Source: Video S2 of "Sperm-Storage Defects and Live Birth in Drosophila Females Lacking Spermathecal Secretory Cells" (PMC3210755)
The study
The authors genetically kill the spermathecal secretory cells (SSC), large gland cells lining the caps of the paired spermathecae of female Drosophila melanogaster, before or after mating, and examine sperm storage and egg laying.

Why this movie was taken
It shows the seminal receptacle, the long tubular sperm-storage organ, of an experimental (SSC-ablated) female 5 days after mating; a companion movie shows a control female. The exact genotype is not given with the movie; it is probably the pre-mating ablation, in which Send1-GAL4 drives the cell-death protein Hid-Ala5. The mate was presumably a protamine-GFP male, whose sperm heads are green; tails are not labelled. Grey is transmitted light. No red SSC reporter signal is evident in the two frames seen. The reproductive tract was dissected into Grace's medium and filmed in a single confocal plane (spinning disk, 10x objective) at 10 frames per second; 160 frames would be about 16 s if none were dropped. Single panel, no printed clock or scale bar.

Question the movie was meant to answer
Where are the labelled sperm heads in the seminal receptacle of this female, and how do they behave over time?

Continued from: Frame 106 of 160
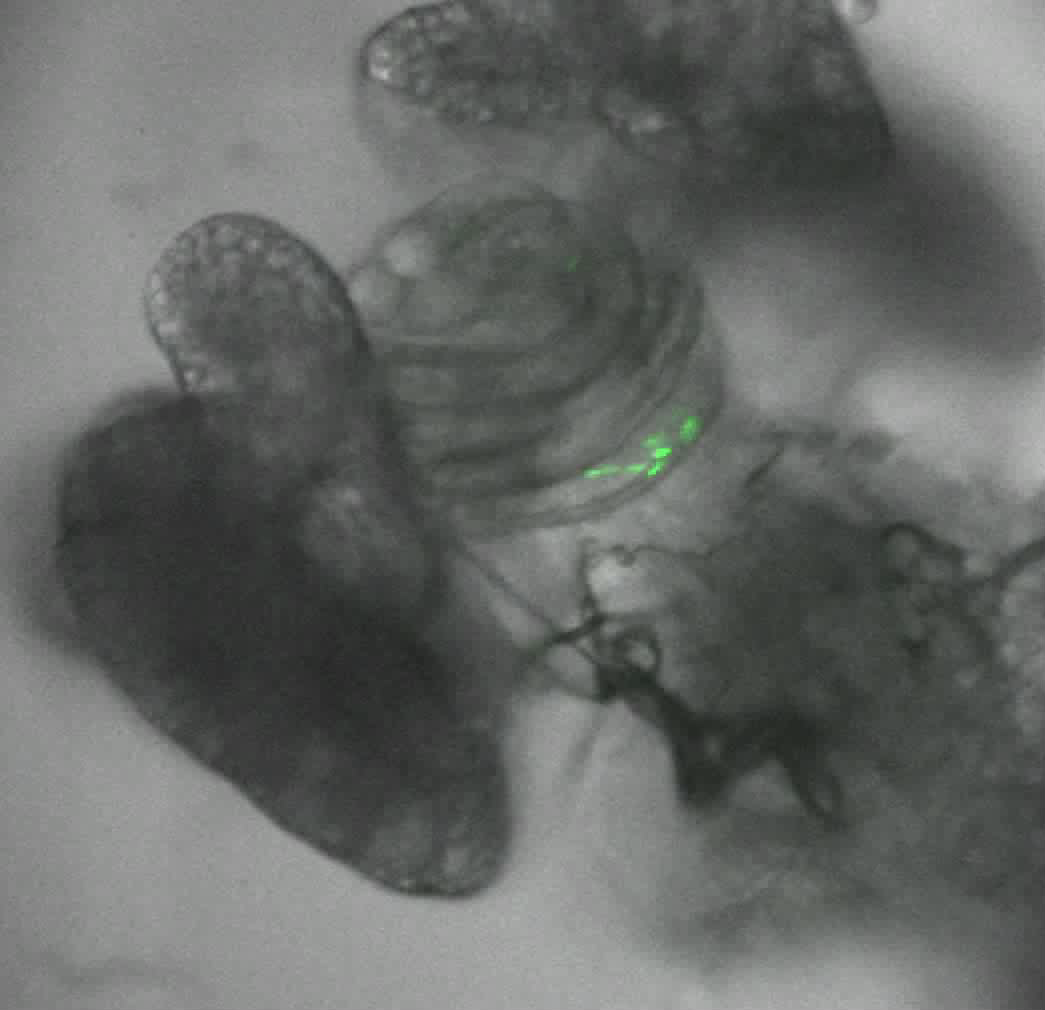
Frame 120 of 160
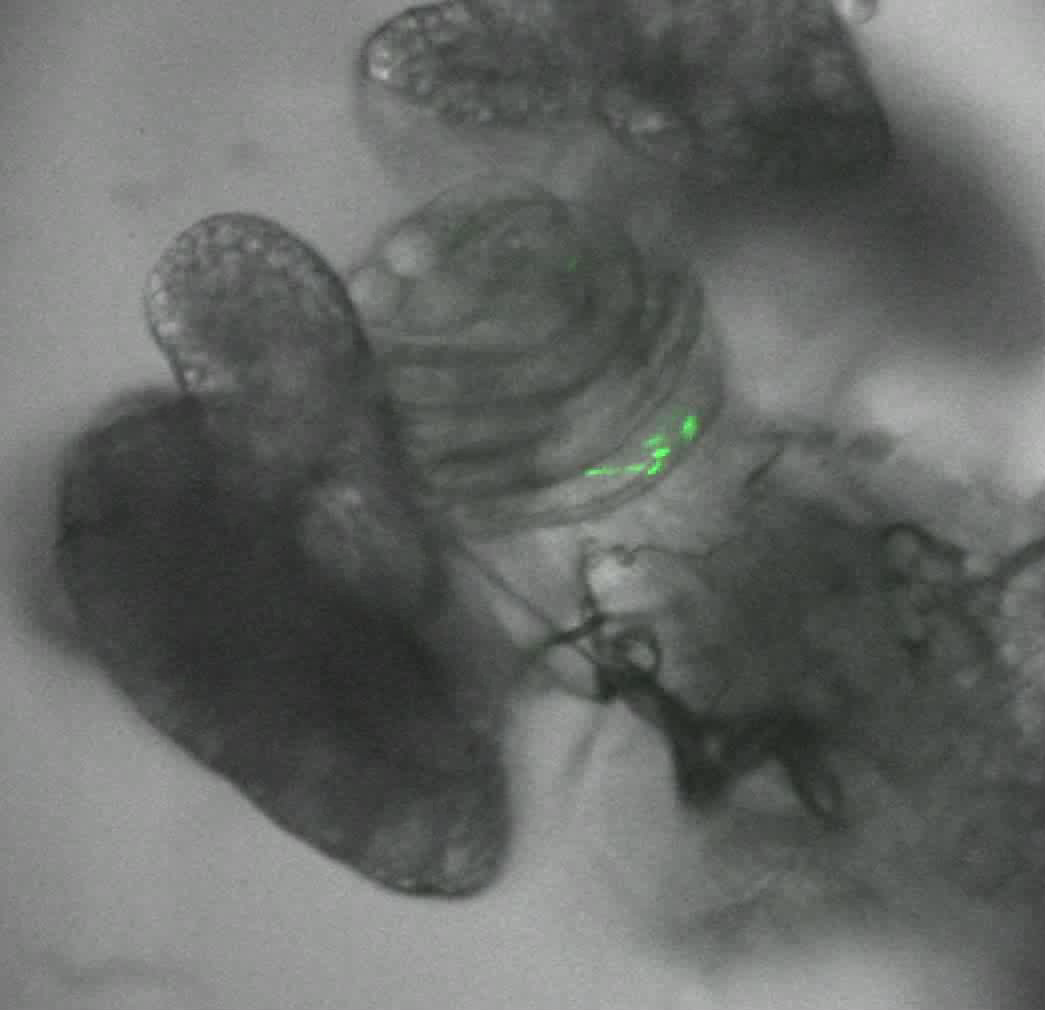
The stored sperm still make no progress along the seminal receptacle, taking the stretch without travel to about 11.9 s if no frames were dropped. The axis-aligned protamine-GFP heads and those in the clump keep their order and their recent angles, and the deeper speck stays faint in place.

The head just beyond the clump becomes compact and bright again without leaving its spot. It has now brightened, dimmed and brightened over several seconds, and the earlier changes outlasted image refreshes, so a slow tilt or a rise into focus fits better than compression flicker. The clump's bright core dims slightly meanwhile, which makes a shared focus drift less likely. A slow change of this kind is far from the rapid sway of swimming sperm, and tangled tails that beat weakly or settle could produce it.

A sustained failure to swim fits better than a brief pause, probably for want of spermathecal secretions, but jammed tails or dissection damage could produce the same picture.

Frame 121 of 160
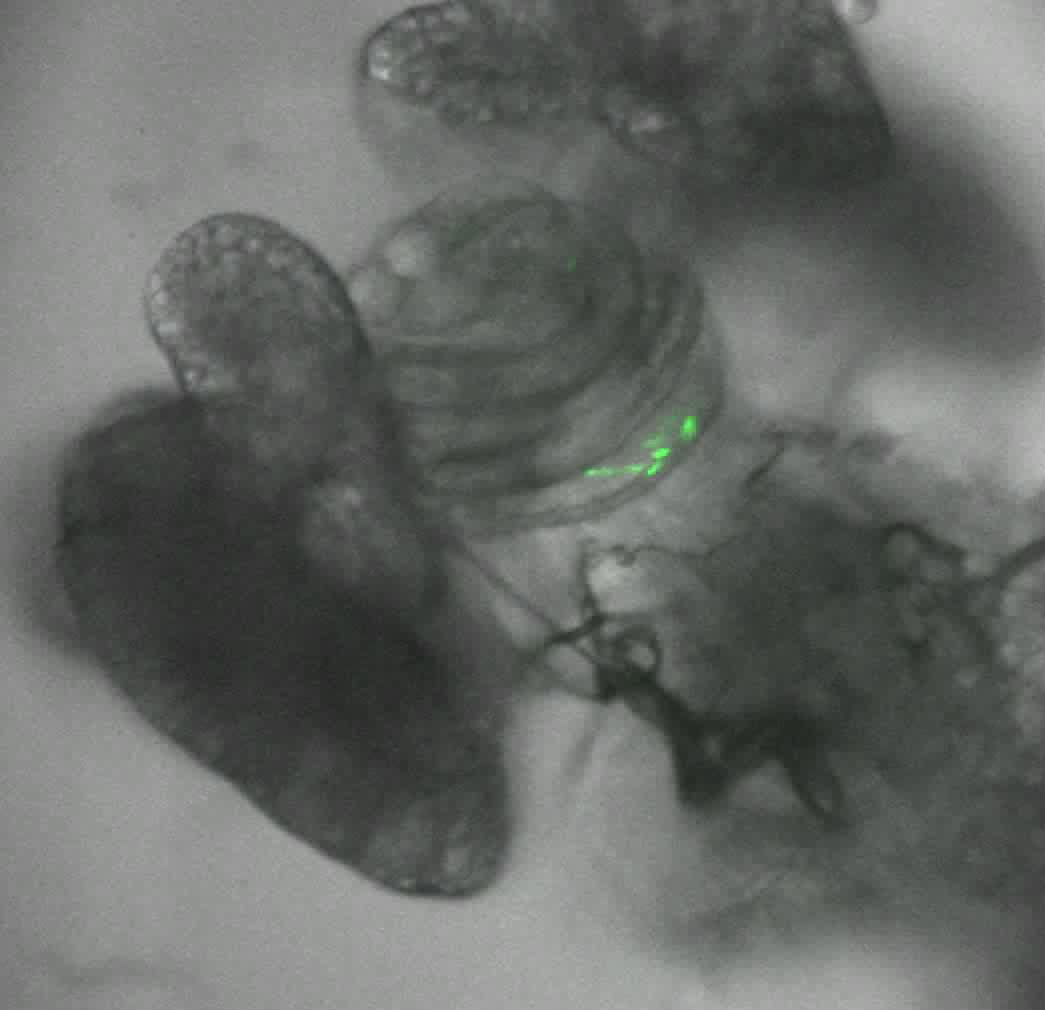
The stored sperm do not visibly move over this step of about 0.1 s. The protamine-GFP heads keep their order and angles along the outer loop of the seminal receptacle, and the deeper speck stays faint in place. The head just beyond the clump remains bright through an image-wide compression refresh, which supports a real change in its tilt or depth. The clump's innermost head looks dimmer and more diffuse. Taken alone that could be a head tipping out of the focal plane, but it comes with the refresh and without a shift along or across the tube, so I would not credit it to a tail beat.

The stretch without travel reaches about 12 s, if no frames were dropped. So short a step leaves the balance unchanged: strongly reduced motility, probably for want of spermathecal secretions, with jammed tails or dissection damage still possible.

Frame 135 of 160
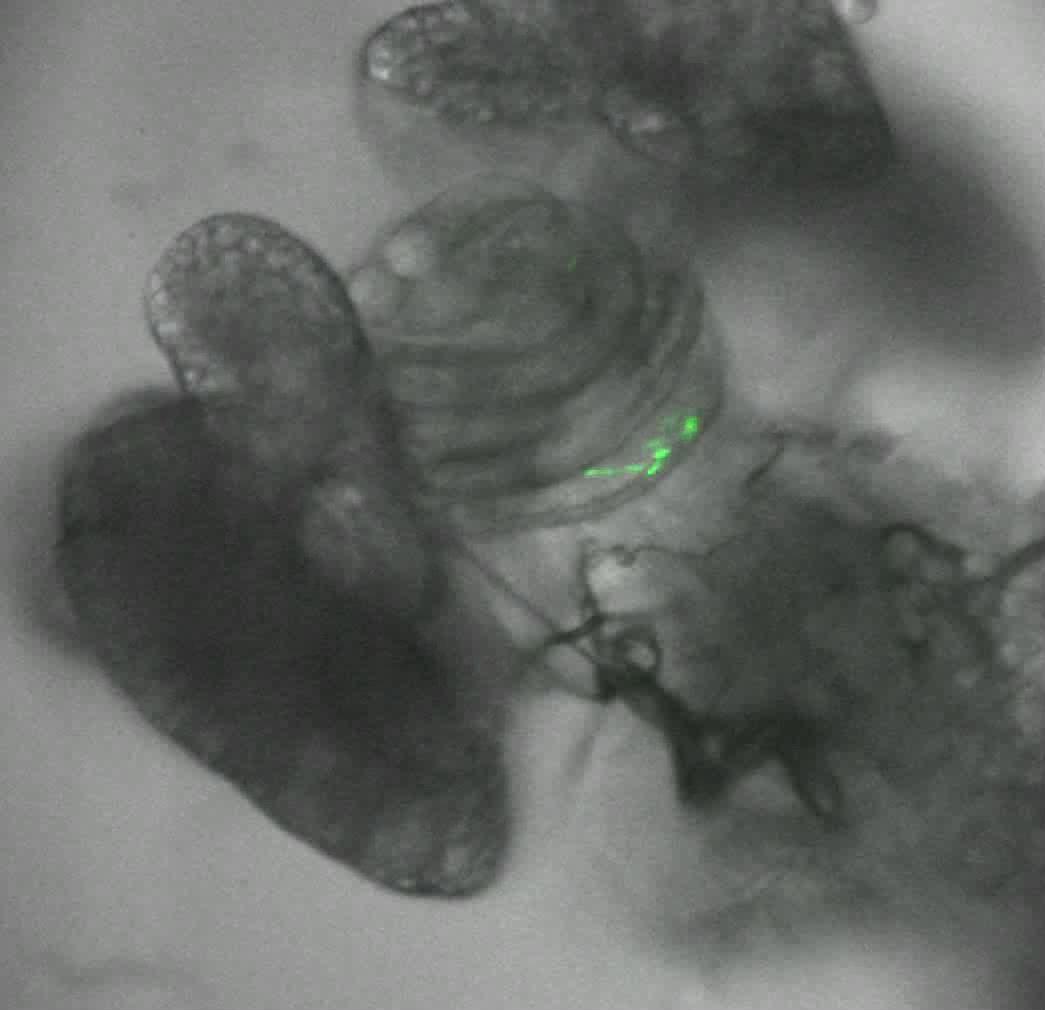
The stored sperm still make no progress along the seminal receptacle, taking the stretch without travel to about 13.4 s if no frames were dropped. The protamine-GFP heads aligned with the tube keep their order and angles, and no head enters or leaves the clump. The clump's innermost head fades further, while the head just beyond the clump stays bright with a rounder outline and no clear shift. The fading may mean that one head is tipping slowly out of focus, but at this faintness compression could also produce it.

The group is not displaced as a whole, so neither muscle nor flow is moving the store. A shared failure to swim, probably for want of spermathecal secretions, remains the leading guess, and the moving sperm of the companion control make routine dissection damage less likely. More of the same cannot separate it from jammed tails; that would take a view of the tails.

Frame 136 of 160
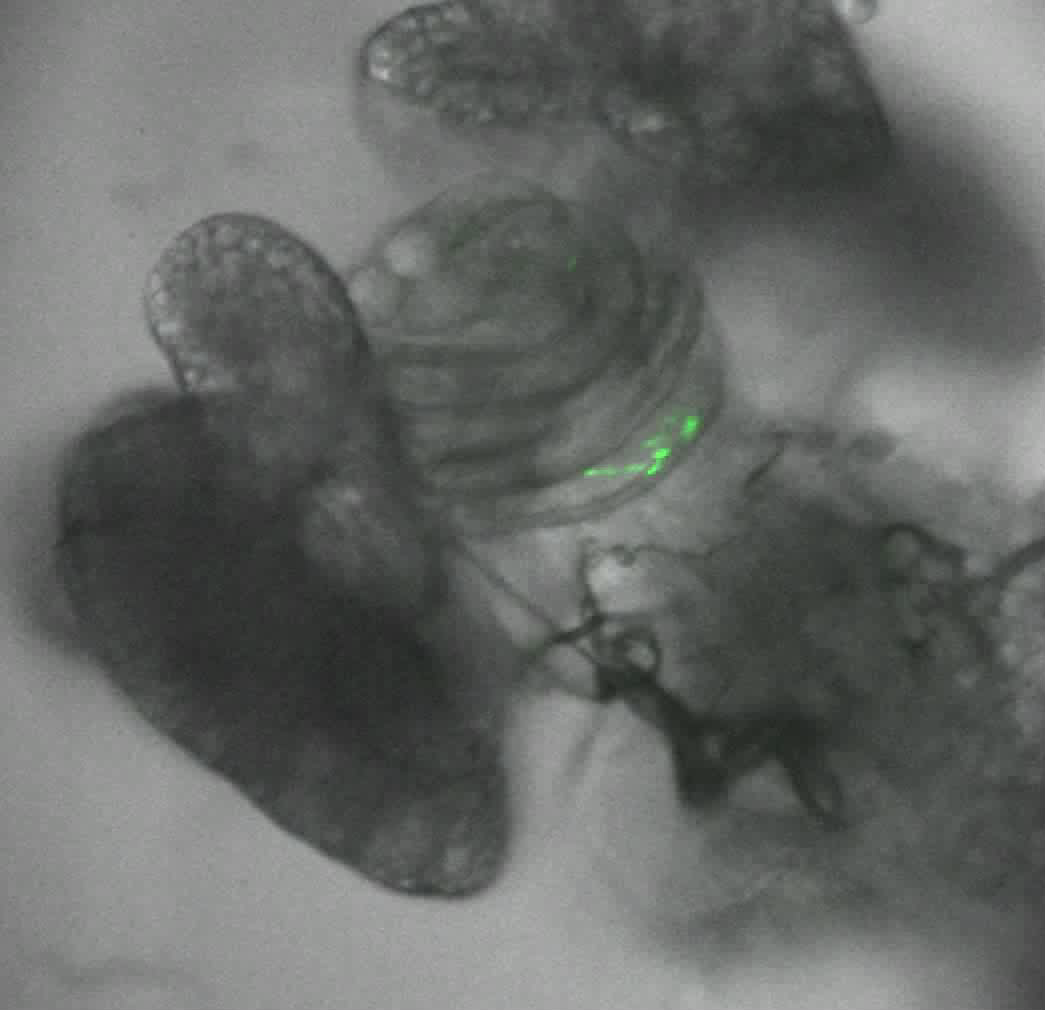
The stored sperm do not visibly move over this step of about 0.1 s. The protamine-GFP heads keep their order and angles along the outer loop of the seminal receptacle. The head just beyond the clump loses the rounder outline I noted last time, and the clump's innermost head regains some brightness, but both stay in place as the whole image is redrawn by compression. So part of that head's recent fading was probably compression and not a head tipping out of focus.

The group is not displaced, so no contraction is moving the store. The stretch without travel reaches about 13.5 s, if no frames were dropped. Strongly reduced motility, probably for want of spermathecal secretions, still fits best, with jammed tails and dissection damage unresolved.

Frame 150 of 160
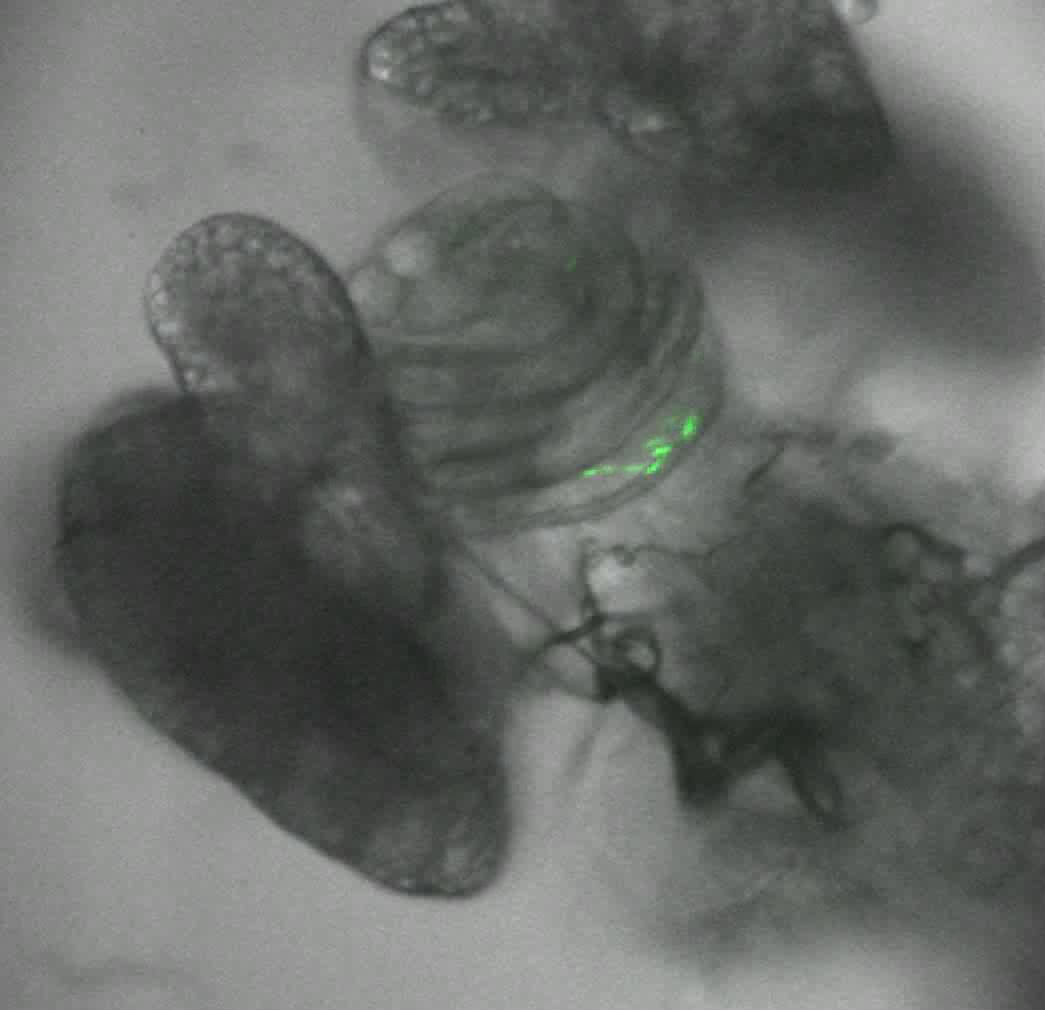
The stored sperm still make no progress along the seminal receptacle, taking the stretch without travel to about 14.9 s if no frames were dropped. The protamine-GFP heads aligned with the tube and those in the clump keep their order, and none leaves the group. The clump now separates more clearly into an inner and an outer part, and the head just beyond it looks narrower, but both changes are smaller than one compression block. Slight rocking or settling in place could be hidden in them.

The group is not displaced, so muscle is not moving the store toward the uterus. Nearly 15 s without travel makes a shared brief pause unlikely. Sperm with strongly reduced motility, probably for want of spermathecal secretions, remain the leading guess, but jammed tails or dissection damage would look much the same here.

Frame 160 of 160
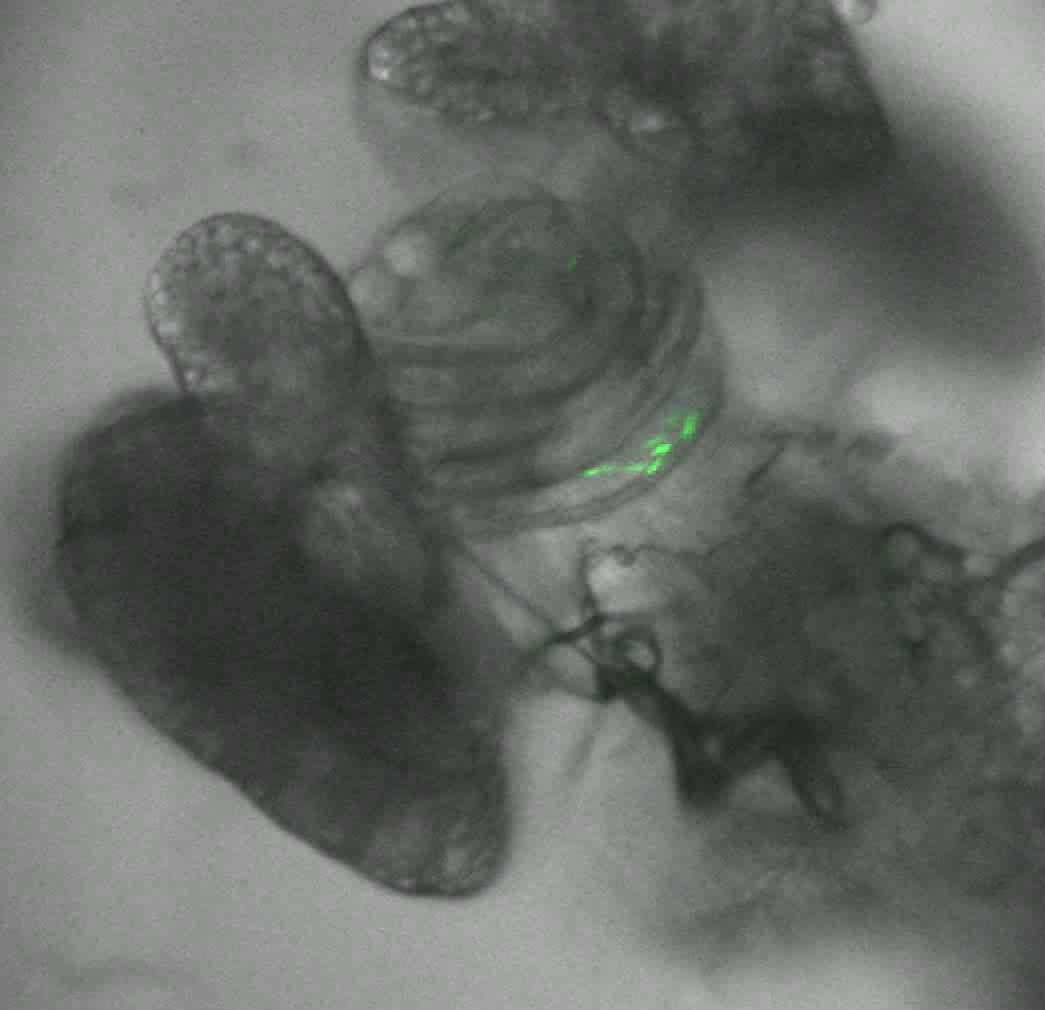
The stored sperm end the movie in the stretch of the seminal receptacle's outer loop where they began, after about 16 s if no frames were dropped, though a few have shifted slightly within the group. Over the last second the protamine-GFP heads again keep their order and angles. The clump's two parts look less separate than in my last note, with no clear head movement, so that division was probably compression. The deeper speck sharpens in the same place. Compared with the start, the head just beyond the clump is brighter, the clump's innermost head is dimmer and the gap beside the clump is fuller.

For this female, then, sperm persist 5 days after mating, but those in view do not swim along the tube. In the companion control at the same age, heads occupy many loops and regroup within half a second. That contrast fits a receptacle whose sperm lose motility without spermathecal secretions, which in other work do reach this organ [PMC9376107]. One female per condition cannot prove the link: jammed tails or harm to this preparation could look similar, weak tail beating is invisible here, and stillness does not prove death.

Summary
The seminal receptacle is a coiled, blind-ended tube that holds sperm near the uterus. The spermathecal secretory cells lie in separate organs, but in other work their products reach this tube [PMC9376107], and sperm stored here without gland secretions are poorly motile [PMC3628084].

Five days after mating, this female's receptacle still holds sperm. Protamine-GFP heads, some aligned with the tube and others overlapping, occupy one stretch of an outer loop, with a faint speck deeper in the coil. From 0 to about 16 s, assuming no dropped frames, no head in view travels along the tube. The group is not rigid: from about 6 to 12 s the clump's innermost head dims, the gap between the clump and the aligned heads fills in, and the head just beyond the clump brightens. These changes largely persist to the end. In the companion control, heads in many loops shift within half a second. Sperm motility is probably strongly reduced here, perhaps because spermathecal products are missing, but jammed tails or harm to this preparation remain possible.

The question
The movie answers this largely. In this plane, labelled heads are concentrated in one outer-loop stretch, and the group stays there from frame 1 to frame 160. The pattern of heads still resembles itself closely after 1.5 s (correlation about 0.85) and partly after 15 s (about 0.64), whereas the control's has mostly changed after 0.5 s (about 0.42). Frames 61 to 121 show slight rearrangement in place.

Absence of travel is clear for the visible heads, but complete immotility is not. The tails are unlabelled and other planes unseen. One experimental and one control female cannot show that gland-cell loss caused the stillness, or that the sperm are dead. The transmitted-light image never changes beyond compression noise and may be a still, so the muscle of the wall cannot be judged; only its failure to carry the heads can.

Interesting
First, the heads rearrange slowly in place over seconds, some brightening while neighbours dim. Feeble beating of tangled tails could do this, or passive settling. That something changed is fairly clear, since the changes outlast image refreshes; the cause is not. Mutant sperm in another study kept beating their tails while their heads stayed still [PMC9915733]. Uncompressed imaging at higher magnification with labelled tails would test it.

Second, the visible heads are grouped in one stretch while other loops look nearly empty, unlike the control, where many loops hold heads. Sperm might jam there after losing motility, lose motility because they jam, or remain after others were used. The grouping in this plane is clear, its cause is not. Whole-receptacle reconstructions at several times after mating, in both kinds of female, would show which comes first.

Third, the speck deeper in the coil lies apart from the clump and also stays in place for 16 s. If it is a sperm head, crowding of heads is not needed for stillness. Confidence is low, because it is near the detection limit and may be autofluorescence. Imaging more planes for isolated heads would test it.

